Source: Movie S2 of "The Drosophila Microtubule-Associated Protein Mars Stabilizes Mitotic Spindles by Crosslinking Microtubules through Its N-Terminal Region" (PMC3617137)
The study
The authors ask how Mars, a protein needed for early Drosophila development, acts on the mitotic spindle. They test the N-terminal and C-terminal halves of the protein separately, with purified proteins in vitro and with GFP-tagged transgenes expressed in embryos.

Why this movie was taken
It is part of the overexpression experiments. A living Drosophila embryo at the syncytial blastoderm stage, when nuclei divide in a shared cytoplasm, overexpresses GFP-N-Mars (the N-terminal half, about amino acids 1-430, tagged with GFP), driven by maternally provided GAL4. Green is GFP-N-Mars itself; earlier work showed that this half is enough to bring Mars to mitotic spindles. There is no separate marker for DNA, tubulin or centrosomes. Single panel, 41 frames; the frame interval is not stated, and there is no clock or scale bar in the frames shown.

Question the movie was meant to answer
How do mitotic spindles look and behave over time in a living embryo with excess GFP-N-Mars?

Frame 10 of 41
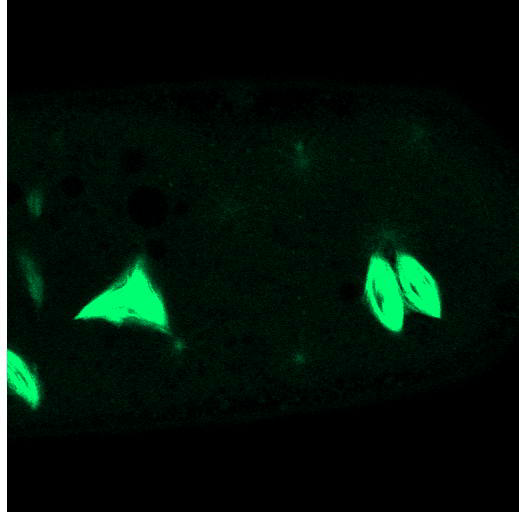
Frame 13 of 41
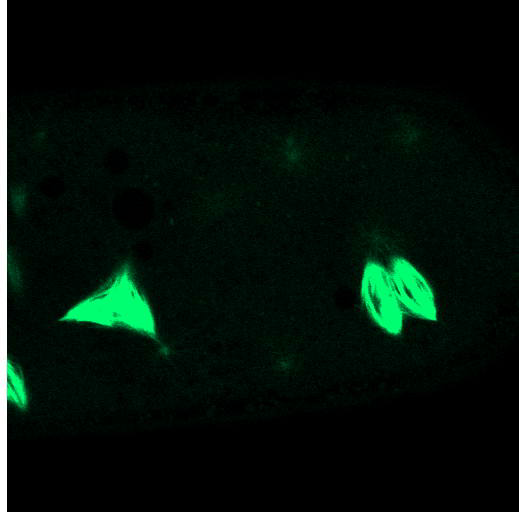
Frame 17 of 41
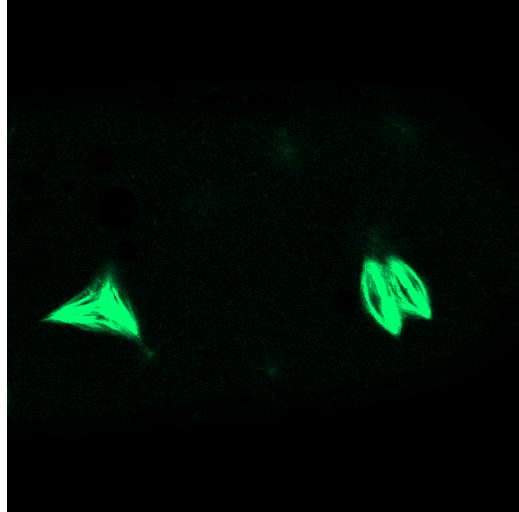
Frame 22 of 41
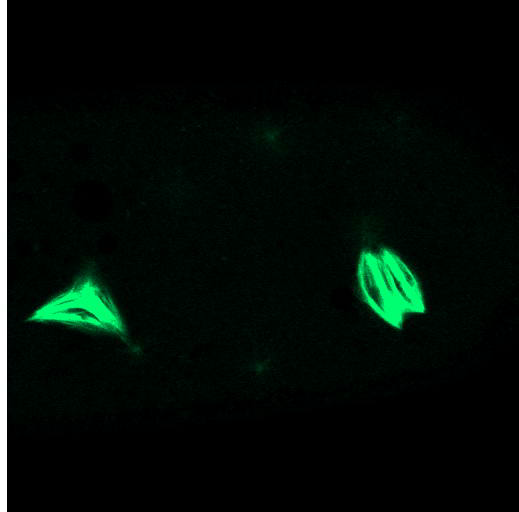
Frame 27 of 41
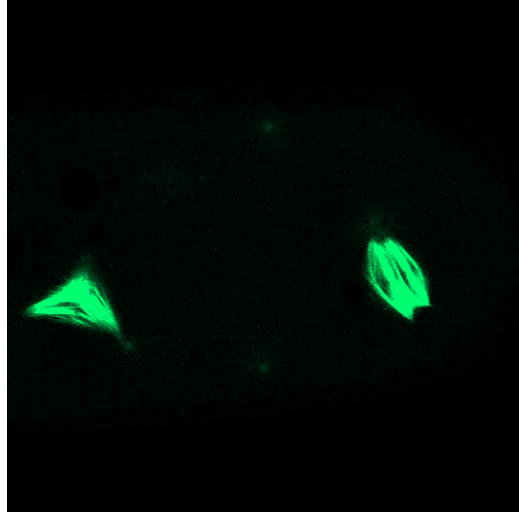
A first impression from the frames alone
Two spindles merge at the aster-free pole while the tips beside the aster stay apart. Seen: the flanks touch by about frame 10 and are bridged by frame 13. The far tips close to almost one tapered pole by frames 33-36. The near tips first draw closer, then hold their spacing and are still notched at frame 38, with faint fibres running from both toward the aster. Spindle length hardly changes, so this is lateral coalescence rather than shortening. Known: minus-end-directed motors can focus poles without centrosomes, and HURP-family proteins bundle microtubules. Inference: a loosely attached aster may hold pole tips apart, while an aster-free pole fuses by cross-linking and motor focusing. The usual expectation is that centrosomes focus poles, so this polarity of fusion is unexpected. It rests on one pair in one optical section.

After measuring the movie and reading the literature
Two spindles zip together, one end last
In one fly embryo with too much of half of the Mars protein, one pair of side-by-side spindles that starts as a V merges within about six minutes, and the initially wider end, away from a star of microtubules, closes into a taper while the end beside the star keeps a small notch; why the ends differ is untested.

The tests that would settle the cause (z-stacks, a centrosome marker, aster ablation, motor knock-down, many pairs) cannot be run on these files. What follows is 1 of 1 merging pair, in one embryo and one optical section.

In the syncytial fly embryo neighbouring spindles normally stay apart. With excess GFP-N-Mars, a microtubule-bundling fragment, two spindles lying side by side become one object from about frame 9 and one tapered body by frames 32-36. The source paper reports exactly this fusion in Fig 3M and its text.

The first reader added a polarity: tips without an aster fuse, those beside the aster stay apart. In plane, the aster is real and one-sided. The far tip gap falls from 49 px to none by frame 32, and the end widths reverse from 48/62 px (near/far) to 35/27. So the unequal closing is seen.

Three things shrink it. First, the pair starts as a V converging on the aster, with near tips 24 px and far tips 49 px apart. About half of the far closure is therefore the V becoming parallel. Second, the near tips do not just hold: their gap falls to about 11 px, and bright-ridge spacing just inside the ends finishes equal, about 15 px at both, although which ridges belong to which spindle is not proven. Third, the ends are equally wide at frames 29-31, and nearly all the overshoot falls in frames 31-36, when the display darkens. Many pixels are saturated, and the near side leaves focus by frame 40. Against this, the far gap closes smoothly at constant gain in frames 16-31, and the near valley stays deeper than the far one in the same late frames.

The causal idea, that an aster holds tips apart, is not supported, and it is not excluded. In the movie's one tripolar figure the aster-bearing corner is as narrow as the aster-free left corner in frames 32-41, though slightly wider in frames 12-28, and a corner with no distinct aster is the blunt one. The Fig 3H spindle has a drawn-out pole at its aster. A D. ananassae study, the nearest other paper opened, found a monastral spindle's astral pole more tapered, but also cites work in which astral microtubules prevent spindle fusion. No other movie contains a merger.

My reading is zipper-like lateral fusion from a V-shaped start, about 60% likely as the main cause, with focus and gain contributing. Left as new is only the measured difference between the two ends of one pair.

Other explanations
(a) The aster holds the near tips apart while the aster-free end is fused by cross-linking or motors: about 12%.
For: aster only at the near end in plane; near ridge spacing flat at about 11-16 px over frames 22-38; taper reverses.
Against: n=1; the near tips were the closer ones from the start; the near gap still falls from 24 to about 11 px; far ridges end at the same spacing. One other figure in the movie (1 tripolar spindle, 10 frames) gives a weak counterexample: 12 px in from the tip, its aster-bearing corner is 11-15 px wide in frames 32-41, like its left corner without a visible aster (12-15 px), while its top corner, also without a distinct aster, is 31-35 px. Going the other way, in frames 12-28 the aster corner was slightly wider than the left one (16-20 vs 12-14 px). Asters at these corners were judged by eye. In the one spindle of Fig 3H the aster-attached pole is the drawn-out one.

(b) Focus, 3D tilt and display gain create the late difference: about 25% as the main cause, and likely a contributor to the overshoot.
For: nearly all overshoot coincides with the gain step at frames 31-35; saturation; drift; near/right side fading by frame 40.
Against: far closure is smooth in frames 16-31 at constant gain, and both ends are compared within the same frames.

(c) Cytoplasmic flow or confinement near the embryo end pushes the spindles together: about 3% alone.
For: the pair moves about 100 px relative to the triangle.
Against: flow alone does not predict a merged taper with fibres bridging the pair.

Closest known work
PMC3617137 (opened; the source). Nearest known: this very fusion event, acentrosomal pointed poles, a cross-linking explanation, outcome set by contact geometry. Left as new: only the measured difference in closing between the two ends of one pair.

PMC9910410 (opened, passages; Hirai 2022, D. ananassae parthenogenesis). Same: spindles in a fly syncytium coupled by sharing one aster; gonomeric spindles with parallel arrays linked at their distal ends with an aster at the poles; rare juxtaposed chromosome sets in one spindle; cites earlier work that astral microtubules prevent abnormal spindle fusion, which is broadly in line with an aster keeping spindles apart. It also reports a monastral spindle whose astral pole is MORE tapered than the anastral one, opposite to the proposed rule. Differs: fixed embryos, mostly tandem, no Mars overexpression.

PMC7328010 (not opened; search summary): coalescence of acentrosomal poles in C. elegans oocytes. Differs: within one assembling spindle.

The Xenopus spindle-fusion paper cited as ref 18 by the source was not found in the searches and not opened; known only through the source's description of dynein-dependent pulling.

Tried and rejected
A first aster comparison, by the brightest spot outside a dilated mask, also gave high values at the far end (2.2-3.0 times background against 3.1-4.0 near, frames 1-13); it was contaminated by spindle halo and was replaced by fans measured outward from each tip. The 70% threshold tip finder jumped from frame 24 on (near gap 37-41 px) and those values are discarded; its frames 1-23 agree with the 40% run. The near-gap value at frame 40 (20 px) comes from a defocused fragment and is discarded. Frame differences showed no repeated frames. The tripolar figure was used as a control and does not support the aster rule, with the early-frame caveat above. Other movies held no second merging spindle pair in the frames viewed. Literature searches for a centrosome that blocks pole coalescence gave no direct match among the hits.

